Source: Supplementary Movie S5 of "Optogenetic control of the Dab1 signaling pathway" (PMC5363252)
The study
The authors built opto-Dab1, the mouse signalling adaptor Dab1 (which normally acts downstream of extracellular Reelin) fused to the plant light-sensitive protein Cry2olig and a fluorescent protein. Blue light is meant to make the fusion cluster, and so switch on Dab1 without Reelin. They test what this does in cell lines and neurons.

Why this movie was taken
It tests illumination of one small spot near the cell body of a cultured primary cortical neuron from an embryonic day 15 mouse, one day after nucleofection with opto-Dab1-mCherry and after 6 h in B27-free medium. Left: confocal opto-Dab1-mCherry (red, 561 nm), showing where the fusion protein is. Right: bright field of the same field. The white circle (about 1.7 µm across) marks the spot repeatedly hit with a 488 nm laser. The printed clock runs from -245 s to 400 s, 5 s per frame; negative times are before blue-light activation. Scale bar presumably 10 µm, as in the matching figure.

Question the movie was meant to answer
Does the neuron's outline or edge activity change once the spot is illuminated, and if so where and when?

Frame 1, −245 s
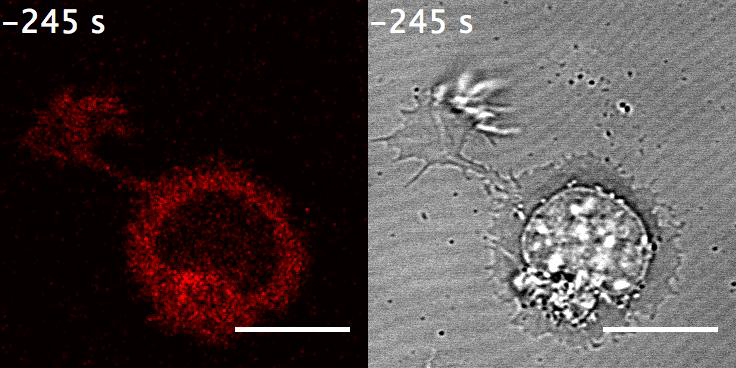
This young cortical neuron carries Dab1, an adaptor that, as known from other work, binds the tails of the Reelin receptors VLDLR and ApoER2. Reelin clusters these receptors, Src-family kinases such as Fyn then phosphorylate Dab1 on tyrosines, and phospho-Dab1 recruits Crk/CrkL, PI3K and Nck, which connect to Rap1, Akt and actin regulation. Opto-Dab1 is meant to bypass Reelin: Cry2olig should oligomerise in blue light, bringing Dab1 molecules together so they become phosphorylated. The experiment asks whether doing this at one spot near the cell body changes the nearby membrane edge.

The neuron is now in its dark baseline, four minutes before activation. Opto-Dab1-mCherry is spread through the cytoplasm without distinct clusters, largely kept out of the big nucleus, and reaches the growth cone. Its strongest signal lies beside the nucleus, where bright field shows crowded granules and vesicles; this probably reflects thicker cytoplasm, though association with membranes there is possible. A thin lamella with a finely spiky margin surrounds the soma, and a single short neurite ends in a spread growth cone with filopodia and high-contrast folds, probably ruffles. The actin-rich edge therefore already looks active before illumination, so any later response must be judged against this baseline.

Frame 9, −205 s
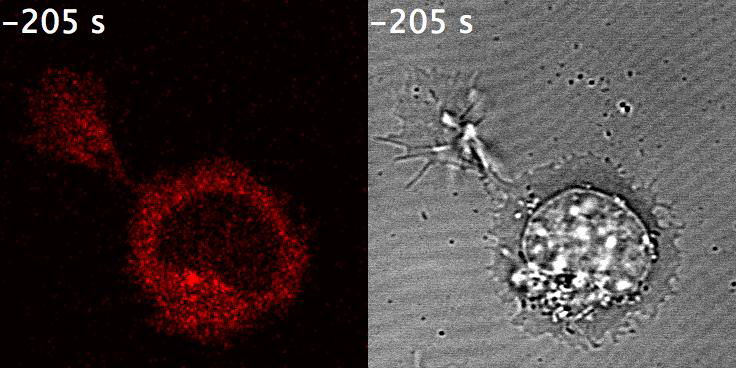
The growth cone is remodelling quickly on its own, well before any blue light. The raised folds along its far side and the flank nearest the soma, probably actin ruffles, swept inward over about 40 s and gathered into a compact, star-shaped knot near the neurite neck. Opto-Dab1-mCherry followed the cytoplasm: the lobe on that flank emptied and the growth cone became narrower. Meanwhile a thin, faint lamella spread at the far margin the folds had left, so part of the edge advanced as another withdrew. Moving a few micrometres in this time fits actin retrograde flow and myosin II contraction known from other growth cones, though neither is labelled here.

The soma's lamella only flickers at its spiky margin, with no net gain or loss. Within the broad opto-Dab1 patch beside the nucleus, next to the granules, a small concentrated spot has become distinct and stays in place. It precedes illumination, so it cannot be a response to the blue-light spot; it may be protein on perinuclear membranes or an aggregate.

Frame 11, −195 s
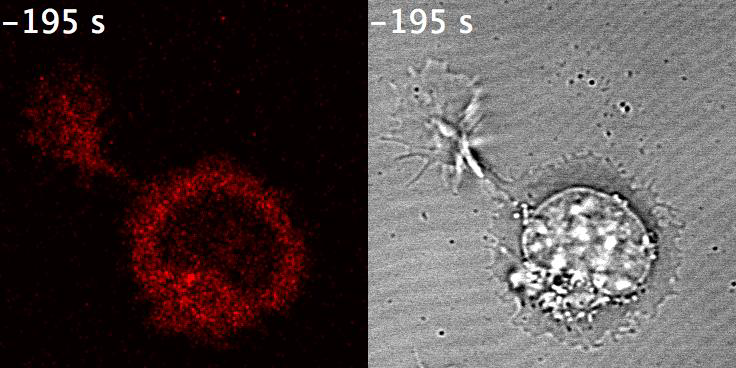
The growth cone keeps rebuilding itself in the dark, pushing out new membrane at its front while folded material stays gathered near the neck. The thin far lamella now has a scalloped, continuous margin a little beyond where its faint edge was 10 s ago, which fits Arp2/3-type actin assembly known from other growth cones. A slight focus change may sharpen that margin. The star-shaped knot has not dispersed: its ridges have stretched along the neurite axis, a new ridge rose on one flank by −200 s, and short spikes have appeared on the other. The outer filopodia now look thinner and more curved, perhaps because tension on them fell.

Opto-Dab1 stays diffuse, tapering from the growth cone into the neurite, with no new clusters. The spot beside the nucleus persists but looks softer in the last frame, as does the whole soma, so focus is likelier than dissolution. The soma's lamella shows no net advance or retreat.

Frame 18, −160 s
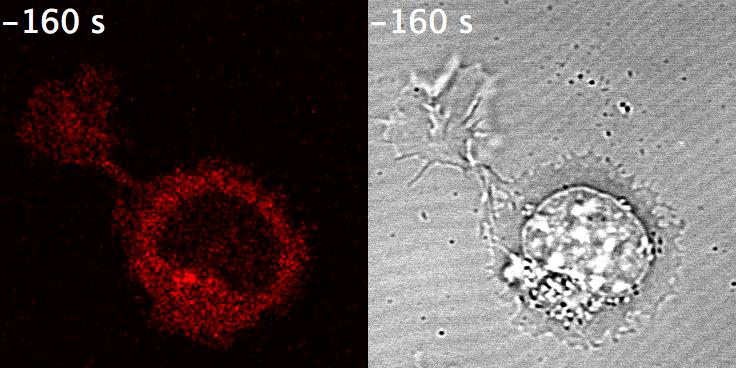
The neuron makes a large protrusion next to its soma in the dark, without any blue light. The star-shaped knot breaks up. By −175 s a fold stands out at the neurite neck, and by −170 s it has lengthened toward the soma's flank beside the granules. It then splays into branching ribs, and by −160 s a thin sheet fills the angle between neurite and soma. Opto-Dab1 enters this sheet, first as a faint streak at −165 s and then as a dim shelf outside the perinuclear ring, so cytoplasm has followed the membrane. A travelling patch of actin assembly, perhaps fed by material from the knot, could explain this.

The growth cone meanwhile spreads flatter, refills the lobe it had emptied, and raises new ruffles at its far margin after −170 s, so its ruffling appears to come in repeated bouts. The perinuclear opto-Dab1 spot sharpened again by −190 s, which supports the focus explanation. Elsewhere the soma's margin only flickers.

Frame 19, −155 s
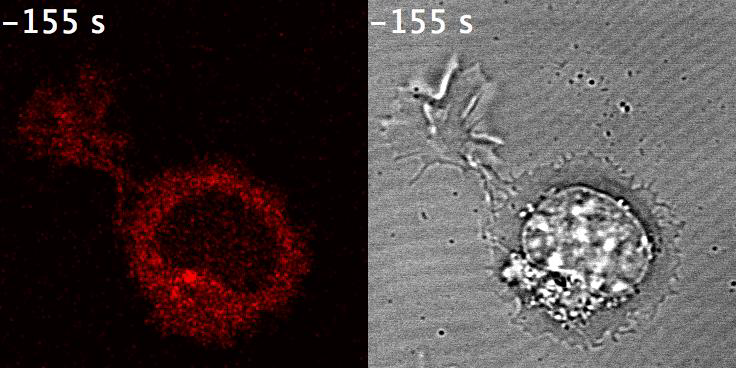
The growth cone carries on its bout of ruffling, and the new sheet between neurite and soma stays in place. The ridge already raised at the far margin bends and thickens, another lies inside, and within 5 s a new straight fold projects from the flank facing the soma. Opto-Dab1 also widens near the neck on that flank, so cytoplasm may be moving in behind the new membrane, although one noisy frame cannot settle this. Actin assembly lifting the edge could raise the fold, with myosin drawing folds together, but neither is labelled.

The branching ribs in the sheet have become simpler, leaving a beaded outer boundary that holds its position. The sheet has therefore neither retracted nor clearly flattened, and it seems to be settling onto the substrate rather than being a passing ruffle. The perinuclear opto-Dab1 spot persists without new clusters, and the rest of the soma's margin shows no net movement.

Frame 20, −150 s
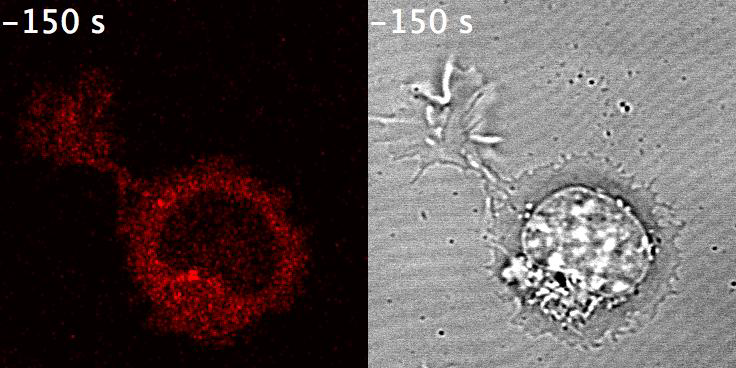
The growth cone carries on its ruffling bout, with actin-based folds now gathering in its interior as filopodia stand out at its far side. The fold at the far margin bends into a hooked ridge that runs inward to shorter, thicker pieces, and the fold facing the soma stays raised, so these ruffles last more than one frame. On the side away from the soma, a long straight filopodium now reaches the edge of the field, while the faint membrane between neighbouring spikes is harder to see. Filopodial growth with withdrawal of that thin veil would fit, but part may be refocusing, since the nuclear texture also changes.

The sheet between neurite and soma keeps its double outline right up to the soma, so this dark-phase protrusion is lasting. Opto-Dab1 narrows again near the neck, making the cytoplasmic inflow I inferred there doubtful. The perinuclear spot persists, and the soma's spiky margin only flickers, still in the dark.

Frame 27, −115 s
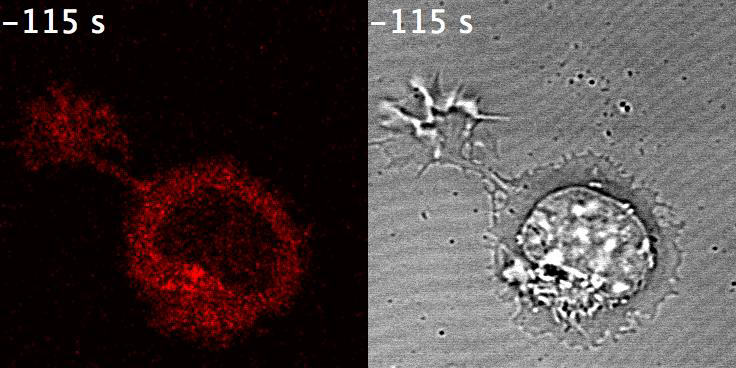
The growth cone completes one ruffling bout and starts another, still in the dark. The fold facing the soma collapses by −140 s as a thick ridge rises along the neurite neck. That ridge breaks up by −135 s and is gone by −125 s. A similar neck fold at −175 s came before the sheet between neurite and soma, but this one adds no obvious new sheet there, so such folds don't reliably produce protrusions.

The hooked far ridge shortens inward, and by −120 s the folds have joined into a thick, branched crest across the growth cone, with spikes projecting from it. Inward flow and contraction of actin could gather the folds this way, while filopodial bundles grow or become exposed. On the soma-facing flank a thin veil spreads after −125 s, and by −115 s faint opto-Dab1 extends into it, probably carried with cytoplasm.

The sheet beside the soma persists, and the soma's margin only flickers. The perinuclear opto-Dab1 spot looks broader at −115 s, but the nuclear texture changes too, so focus is the likelier cause.

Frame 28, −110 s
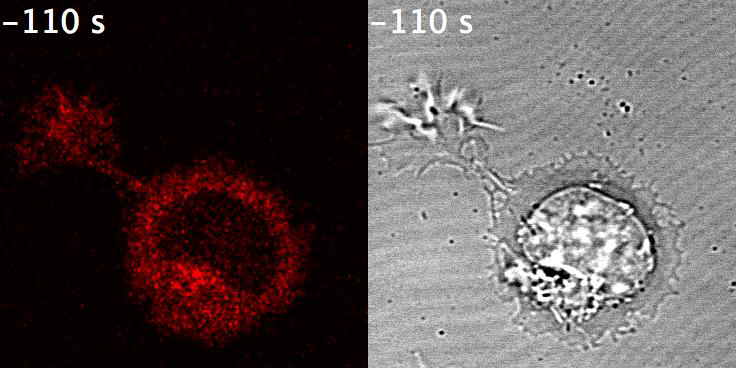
The growth cone pulls back the thin veil it had just spread toward the soma, still in the dark. The fine ribs on that flank are gone within 5 s, leaving only a small rounded loop beside the neurite neck, and the faint opto-Dab1 that had entered the veil withdraws with it. The veil therefore probably failed to gain lasting adhesion, a common fate of such protrusions in other growth cones. The thick crest breaks into separate ridges and spikes, which would fit actin folds disassembling or being pulled apart, although the softer nuclear texture suggests refocusing adds to this.

Below the granules, short straight lines appear in the soma's lamella, possibly small folds, but its outer margin makes no clear net advance. The perinuclear opto-Dab1 now looks like a broader patch than a compact spot. With the focus changing, this is not evidence of dispersal, and no new clusters form.

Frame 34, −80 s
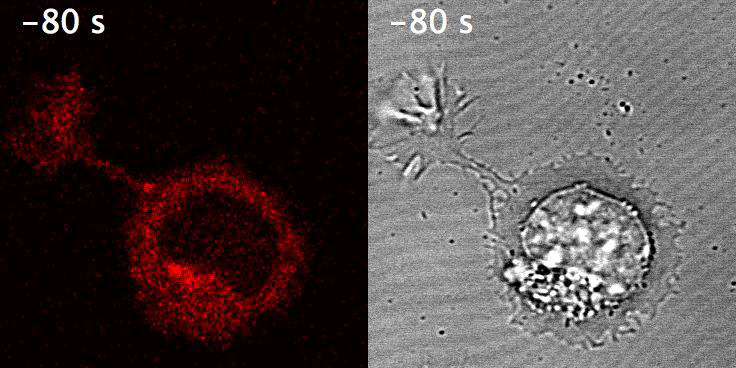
The growth cone reorganises from a tangled crest into a radial fan of ribs and spikes, still in the dark. The loop at the neurite neck is gone by −100 s, and opto-Dab1 empties from the lobe on that side by about −90 s, leaving bare spikes there. The cytoplasm has therefore pulled back between them; these could be filopodia or retraction fibres. From −90 s one long straight ridge crosses the growth cone, and by −80 s several ribs point outward from its centre. Actin bundles aligning under tension would explain this, though actin is unlabelled. On the opposite flank, a short thick fold rises from −90 s, so withdrawal and new ruffling again occur side by side.

The sheet beside the soma persists, and the soma's margin only flickers. The perinuclear opto-Dab1 patch is sharp again but has changed shape: it is drawn out along the nuclear border, its brightest end now about 1.5 µm nearer the neurite side while a weaker lobe stays behind. Stretching of a membrane compartment would fit, and it happens without any blue light. A small bright point at the neurite base at −80 s is too brief to call a cluster.

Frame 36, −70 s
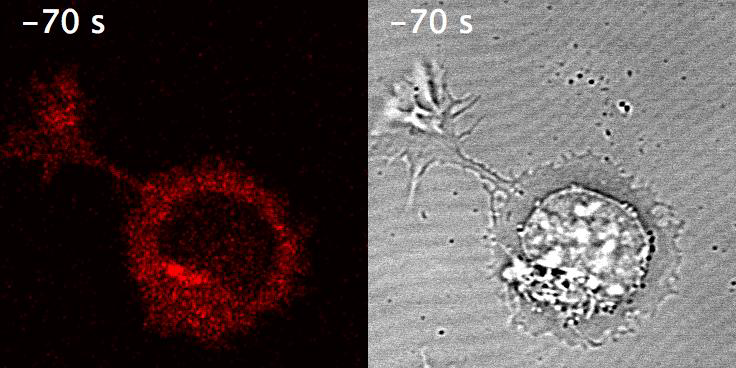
The growth cone swaps a raised fold for a long tapered spike and draws its cytoplasm in between its extensions, still in the dark. The thick fold that rose after −90 s still stands at −75 s, its outer tip blurring outward. By −70 s it has become a thin process reaching well beyond the fold, with membrane curving tautly into its base. That much reach in about 5 s is probably too fast for filopodial actin assembly alone, so a raised spike or ruffle tipping down onto the substrate seems likelier. Opto-Dab1 now narrows to a core with arms toward the field edge and the spike's base, which fits withdrawal around anchored points. The radial ribs meanwhile crowd into a compact set of ridges.

A fine line crosses the sheet toward the granules from −75 s, possibly a tension fold or actin bundle, though focus shifts too. The soma's margin shows no net movement. The opto-Dab1 point at the neurite base has dimmed, while the perinuclear patch stays drawn out along the nuclear border, with its brighter end on the neurite side.

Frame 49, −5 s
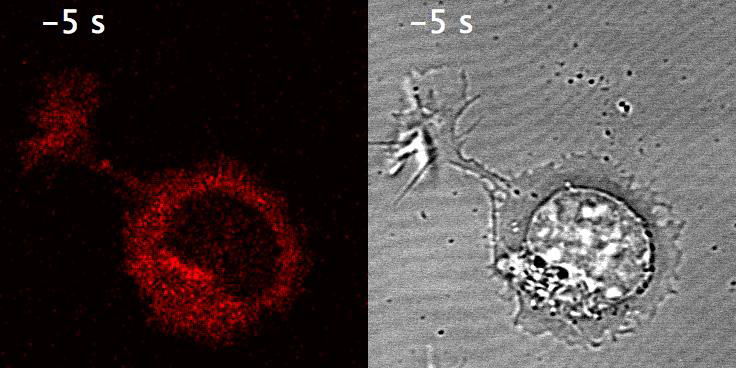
The growth cone repeats the cycle seen near −205 s in the last moments before illumination: it gathers its ruffles inward, then advances a thin sheet. Folds at the far margin curl over by −50 s and pack into thick ridges by −35 s, while opto-Dab1 draws into a rounder core. From −15 s a veil spreads where they had stood, and by −5 s opto-Dab1 broadens into that region as the ridges shift toward the flank that carries the tapered spike. Actin retrograde flow and contraction followed by new edge assembly would explain this. The spike persists but swings outward, as if anchored only at its base.

The outer edge of the sheet beside the soma changes from beaded to smooth and straight, probably under tension. A long straight line, probably a fold or bundle, stretches from the granules to the margin by −30 s and is gone by −20 s; the margin there ends where it began. Opto-Dab1's perinuclear patch now has two lobes, about 2 µm apart along the nuclear border by −5 s. Another opto-Dab1 point appears partway along the neurite at −60 s and creeps about 1 µm toward the growth cone, as a transported organelle might. The soma's margin on the side away from the neurite stays flat throughout the dark.

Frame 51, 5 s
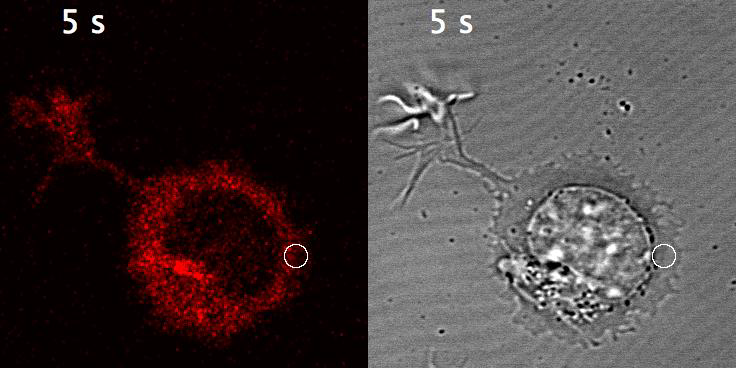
The neuron has just entered its blue-light phase, but the soma's edge beside the illuminated spot, on the side away from the neurite, shows no response yet. Its spiky margin stays in place, and opto-Dab1 there is no denser than in the dark. Five seconds may be too short for visible clustering, phosphorylation and actin assembly.

The growth cone, in contrast, looks abruptly different. Its far veil still spreads at 0 s, but by 5 s thick curled folds stand there, while the raised ridges on the flank with the tapered spike give way to thin, flat spikes. Opto-Dab1 narrows into a core with arms, one running along the tapered spike, and the bright point in the neurite lies about 1.5 µm nearer the growth cone after creeping only 1 µm in the previous minute. The bright-field contrast also drops by a quarter at this step and stays lower, so an unrecorded pause while the laser was set up is the likeliest explanation. With similar swings in the dark, and some 20 µm for activated Dab1 to diffuse, these changes are not evidence of signalling.

The sheet beside the soma regains its beaded edge, so any tension smoothing it was temporary. Opto-Dab1's perinuclear patch brightens, but the nucleus softens too, suggesting refocusing.

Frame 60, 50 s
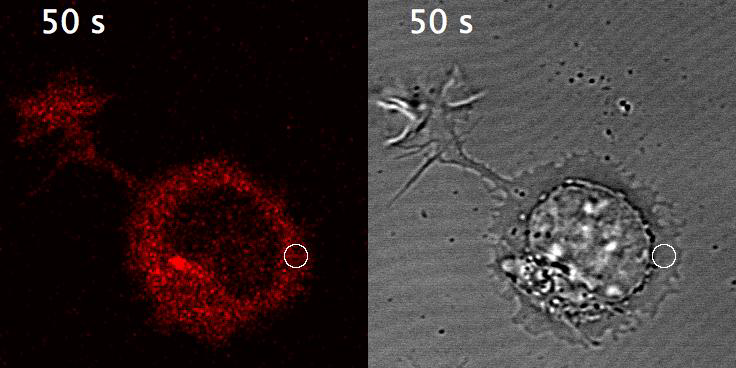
The neuron makes its first faint local response: opto-Dab1 begins to build up around the illuminated spot. From about 35 to 50 s its signal in the thin outer lamella there rises by roughly 40 per cent and the cytoplasm round the spot edges above its dark range, with no rise on the granule side. The margin itself has not moved, so the protein gathers before the edge responds. Light-driven Cry2olig oligomers that diffuse slowly or stick to membrane would be trapped this way; local thickening of the lamella is the alternative. No separate clusters are resolved, but small oligomers could lie below what this noisy signal shows.

The growth cone meanwhile unpacks the curled folds. A pale veil spreads beyond them from about 15 to 35 s, then becomes a pointed, ribbed sheet by 45 s as the thick ridges thin and separate. Opto-Dab1 refills this region, broadening from a narrow core into a fan with an arm along the soma-side spike, so cytoplasm follows the membrane. Edge actin assembly with fold flattening would fit, as in the dark cycles. The older tapered spike dims in opto-Dab1, probably as it thins.

Opto-Dab1's point at the neurite neck brightens at 20–45 s and fades by 50 s, but it predates the light.

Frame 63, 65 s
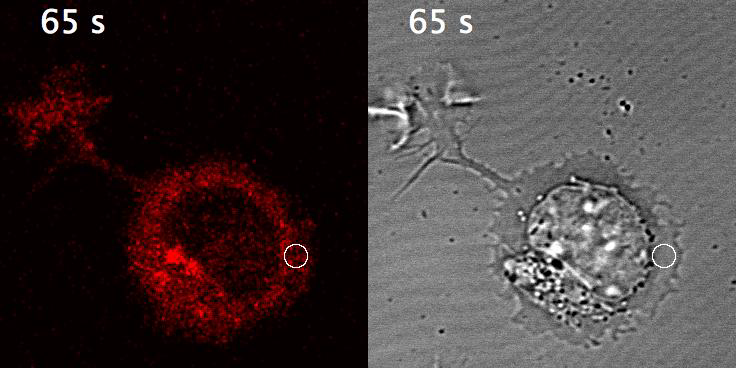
The soma continues to gather opto-Dab1 around the illuminated spot, and its margin directly outside the spot now begins to edge outward. The cytoplasm round the spot is about 20 per cent brighter than in the dark, the lamella beyond it more than half as bright again, and by 65 s the margin there lies about 0.3 µm beyond its dark position. That is small, but the dark margin held still to about 0.1 µm. Local Dab1 oligomers acting on actin would fit; a brief spontaneous advance cannot yet be excluded.

On the far side of the nucleus, the perinuclear opto-Dab1 patch becomes rounder and brighter by 60 s, with a second patch among the granules, and by 65 s another lies along the nuclear border. The patch was already lobed and drawn out in the dark, and the granules and nuclear border sharpen at the same time, so reshaping or refocusing of a membrane compartment is likelier than new clustering by light.

The growth cone starts raising folds again: by 60 s two thick, straight ridges stand on opposite flanks, while the pointed sheet between them becomes a blunter veil. Opto-Dab1 becomes more lobed around them. Similar ruffling occurred in the dark.

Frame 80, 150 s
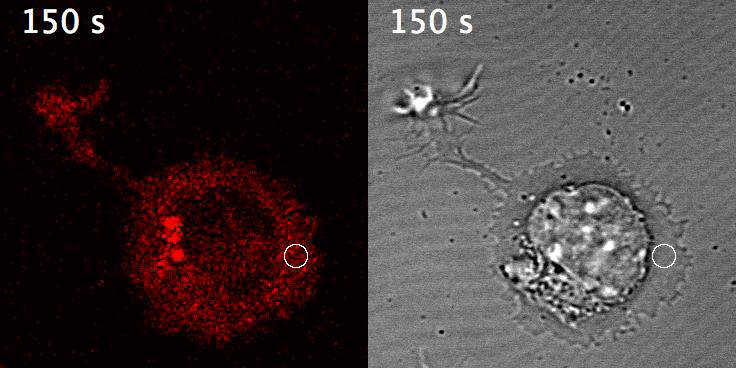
The soma's lamella advances steadily beside the illuminated spot while opto-Dab1 shifts toward that side. The margin there moves out from about 60 s, broadens into shallow lobes, including below the spot, and by 150 s lies roughly 0.6 to 1 µm beyond its dark position; the granule-side margin shows no gain. Opto-Dab1 round the spot is now about 1.7 times its dark level, while the cytoplasm on the neurite side has lost roughly a tenth and the soma's total barely changes. The protein is therefore redistributed, as expected if light-made oligomers are captured locally. Together with the advance, this fits local Dab1 signalling to actin, although phosphorylation and actin are unseen and no separate clusters form at the spot.

Beside the nucleus, opto-Dab1 separates into two main bodies joined by weaker ones. The leading body has moved about 3 µm along the nuclear border toward the neurite since 65 s, while the other stays near the granules. It had begun to divide in the dark, so this looks more like a membrane compartment being stretched and carried than clusters made by light.

The growth cone contracts: its long tapered spike shortens and is nearly gone by 105 s, and a veil spread at 95 s gives way to a central knot with long spikes. Opto-Dab1 narrows into a forked core, as in the dark cycles.

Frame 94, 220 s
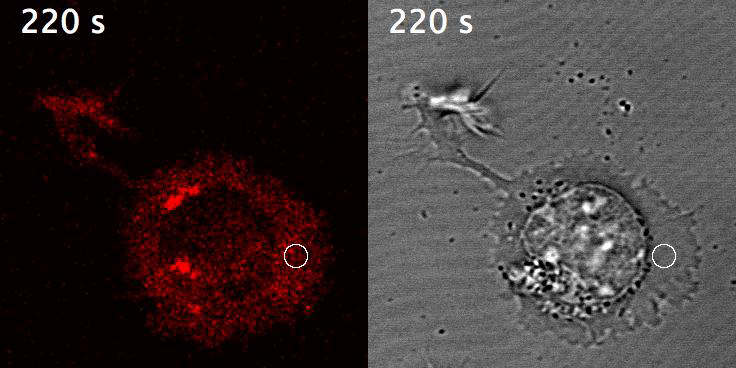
The soma's lamella keeps advancing next to the illuminated spot, gaining nearly another 1 µm. The advance is fastest from about 150 to 200 s but does not stop there, and by 220 s the margin lies about 1.5 µm beyond its dark position, as a broad lobe that extends below the spot. Faint opto-Dab1 fills it, about four times brighter than that zone was in the dark. By 210 to 220 s short folds mark the lamella below the spot and a fine radial line crosses it above. The granule-side margin still only flickers. Opto-Dab1 round the spot stays well above its dark level while the far cytoplasm keeps dimming. This persistent asymmetry strengthens the case for local Dab1-driven actin assembly, although no separate clusters are resolved and one cell cannot exclude spontaneous spreading.

Opto-Dab1's perinuclear bodies separate fully by 160 s. One moves a further 2 µm toward the neurite by about 195 s and elongates along the nuclear border; the other stays near the granules. This looks like a membrane compartment, perhaps Golgi or endosomes, being rearranged rather than free clusters growing.

The growth cone's knot opens into ridges and soma-facing spikes, with opto-Dab1 extending along them, much as in the dark.

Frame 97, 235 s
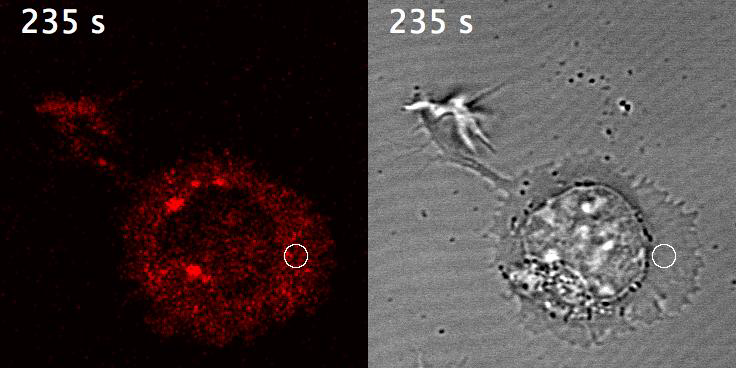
The soma's opto-Dab1 bodies keep dividing and moving along the nuclear border. At 220 s the group nearest the neurite is one elongated body. Its outer part separates by 225 s, looks loop-like at 230 s and becomes two small spots by 235 s, the leading one about 2 µm farther round the nucleus, away from the neurite. The larger part stays put. Stretching, fission and directed travel at about 0.2 µm/s fit membrane pulled by microtubule motors better than growing clusters, though neither membranes nor microtubules are labelled. The opto-Dab1 point at the neurite neck also shifts about 1 µm toward the soma after 225 s, so it may ride on a moving organelle too.

Beside the illuminated spot, the soma's lamella is still creeping outward, by some 0.3 µm, so the spread has slowed rather than stopped. Its flank toward the neurite side also begins to bulge, widening the lobe, while folds below the spot change shape. Opto-Dab1 there remains dense.

The growth cone's soma-facing spikes thicken into splayed ribs and opto-Dab1 there dims, resembling earlier dark ruffling.

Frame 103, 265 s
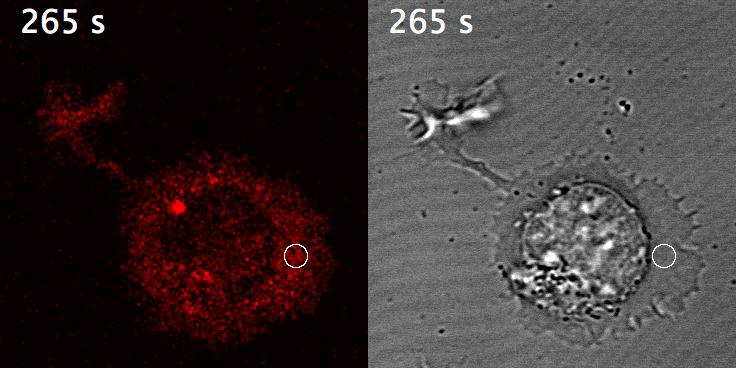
The soma's lamella reaches its greatest spread beside the illuminated spot, about 2 µm beyond its dark position, at roughly 245 to 265 s. The advance then stops, and a different activity begins: a fine line touches the margin next to the spot at 260 s and becomes a short raised ridge by 265 s, probably the first lifting of the edge into a ruffle. A short fold also stands below the spot. Opto-Dab1 round the spot is about 1.7 times its dark level, while the far cytoplasm has lost about a fifth. No separate clusters are resolved.

The two small opto-Dab1 spots on the nuclear border come back together by 245 s and then fade, so the steady directed travel I inferred at 235 s did not continue. The larger body rounds up and stays bright, whereas the granule-side one dims into a diffuse patch. Reshaping membrane or movement out of the focal plane fits better than progressive clustering. The neurite point travels about another 1 µm toward the soma by 245 s and halts at a bead-like swelling, supporting a carried organelle or a moving thickening.

The growth cone swings its soma-facing ribs away from the soma and packs them into one thick ridge by 260 s, while a fold at its other end curls toward the neurite. Contraction pulling poorly attached folds together would fit, as in the dark.

